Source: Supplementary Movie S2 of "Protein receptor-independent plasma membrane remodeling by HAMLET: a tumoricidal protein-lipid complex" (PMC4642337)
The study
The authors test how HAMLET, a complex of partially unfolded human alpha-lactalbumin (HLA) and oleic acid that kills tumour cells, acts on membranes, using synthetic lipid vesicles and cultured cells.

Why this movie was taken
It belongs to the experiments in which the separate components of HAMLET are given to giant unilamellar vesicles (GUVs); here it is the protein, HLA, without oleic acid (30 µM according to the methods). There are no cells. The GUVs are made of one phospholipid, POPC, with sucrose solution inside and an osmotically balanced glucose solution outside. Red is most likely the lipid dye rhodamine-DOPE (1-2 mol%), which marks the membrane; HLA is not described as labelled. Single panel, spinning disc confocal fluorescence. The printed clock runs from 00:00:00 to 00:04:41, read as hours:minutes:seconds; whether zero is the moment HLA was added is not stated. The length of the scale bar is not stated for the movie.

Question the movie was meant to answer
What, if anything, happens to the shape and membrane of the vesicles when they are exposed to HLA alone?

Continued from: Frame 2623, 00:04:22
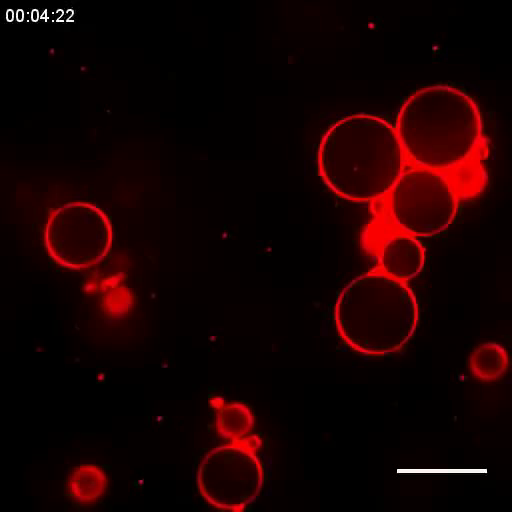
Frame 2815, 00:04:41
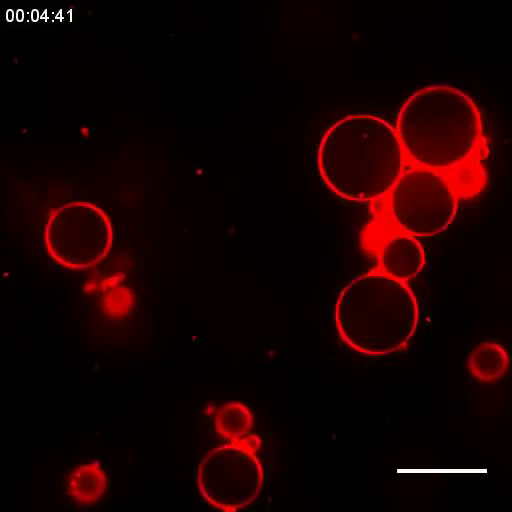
The large POPC bilayers keep their area and enclosed volume to the end of the movie at 281 seconds, so HLA alone causes no visible remodelling. The cluster holds its joints and smooth, round rims, with no tube, collapse or swelling.

Only the small lipid bodies change. The one on the companion's shoulder slides down its side and fades from about 275 seconds, ending slightly apart from the rim; it is probably a loosely held vesicle leaving focus or detaching. On the lowest cluster vesicle, the haze left on the lower rim where the earlier body faded sharpens again into a compact spot by about 278 seconds. It is therefore probably the same held body back in focus rather than a new arrival or a new bud. The small vesicle far from the cluster regains several spots. Tiny attached buds remain possible. Two specks now lie within one upper large vesicle, one against its inner face, fitting trapped cargo.

The bilayer's stability suggests that HLA binds weakly or inserts too little to overcome tension. In other work, HLA did not bind to lipid vesicles at neutral pH and did not make them leak, whereas HAMLET did both [PMC2826418]. Here, unlabelled HLA could still bind unseen, and small leaks would not show.

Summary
Each POPC vesicle is a closed, fluid bilayer around sucrose, whose shape depends on membrane area, enclosed volume, tension and bending stiffness. HLA inserting into one leaflet could add area or curvature and cause undulations, buds or tubes.

The large bilayers stayed round, at nearly constant diameter, whenever they could be followed. A sudden flow at about 5 seconds carried and turned the clustered vesicles until about 12 seconds without breaking the lipid-rich joints of the lower chain. The three largest clustered vesicles afterwards match three of the starting four within about 3%, and a smaller one fits the fourth, so probably none was lost. The equal shifts at about 18 to 21 seconds were probably stage repositioning. A weak current then carried free particles past the nearly still vesicles until about 80 seconds; the vesicles had probably settled because sucrose is denser than glucose. The chain folded slightly by about 52 seconds, slowly reopened, and slid as a unit at 226 to 227 seconds, with its membranes unchanged.

The visible changes were in small lipid bodies, which appeared, slid and faded on rims throughout. No tube, collapse or large vesicle rupture was seen by 281 seconds.

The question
HLA alone caused no visible change in the shape or integrity of the large vesicles. From 22 to 281 seconds the lowest cluster vesicle, the large one near the chain's top and the isolated vesicle keep their diameters within about 2%, with no lasting trend. The lowest one also matches its probable counterpart at time zero.

The movie answers the question partly. It argues well against gross remodelling within about 4.7 minutes. Such remodelling would be easy to see: in a companion movie of the study (S1A, treatment not printed, probably HAMLET), a large vesicle shrinks into a spreading tangle of lipid within about 25 seconds. The result agrees with earlier work in which HLA neither bound lipid vesicles at neutral pH nor made them leak, while HAMLET did both [PMC2826418]. The movie cannot exclude unseen HLA binding, small leaks or tiny buds, because HLA is unlabelled and small rim bodies remain ambiguous. The time of HLA addition is unknown, and no untreated vesicles are shown here for comparison.

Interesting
1. Small lipid bodies turn over on the rims. On the lowest cluster vesicle, bodies at about 75, 145 and 278 seconds each sharpen from a haze already beside the membrane, and one fades back into haze at about 234. They are probably held particles or tiny vesicles sliding over the fluid bilayer and crossing focus; weak HLA-driven stickiness or budding is possible but unsupported without controls. Counting them in volume stacks with and without HLA, using particles of a second lipid dye, would separate capture from budding.

2. Lipid-rich joints survive a flow reversal and bend like hinges at 5 to 12 seconds, and the chain later folds and reopens while neighbours keep contact. The joints are probably residual membrane from vesicle formation; I am fairly sure of the linkage, but not of bilayer continuity. Photobleaching one vesicle and watching for dye exchange across the joint would test continuity.

3. The large membranes show no clear undulations, so tension may hide weak HLA insertion. I am moderately sure they are taut, as imaging can blur fast fluctuations. Osmotically deflated vesicles, micropipette measurements of area and tension, and labelled HLA would show whether slack membranes respond.

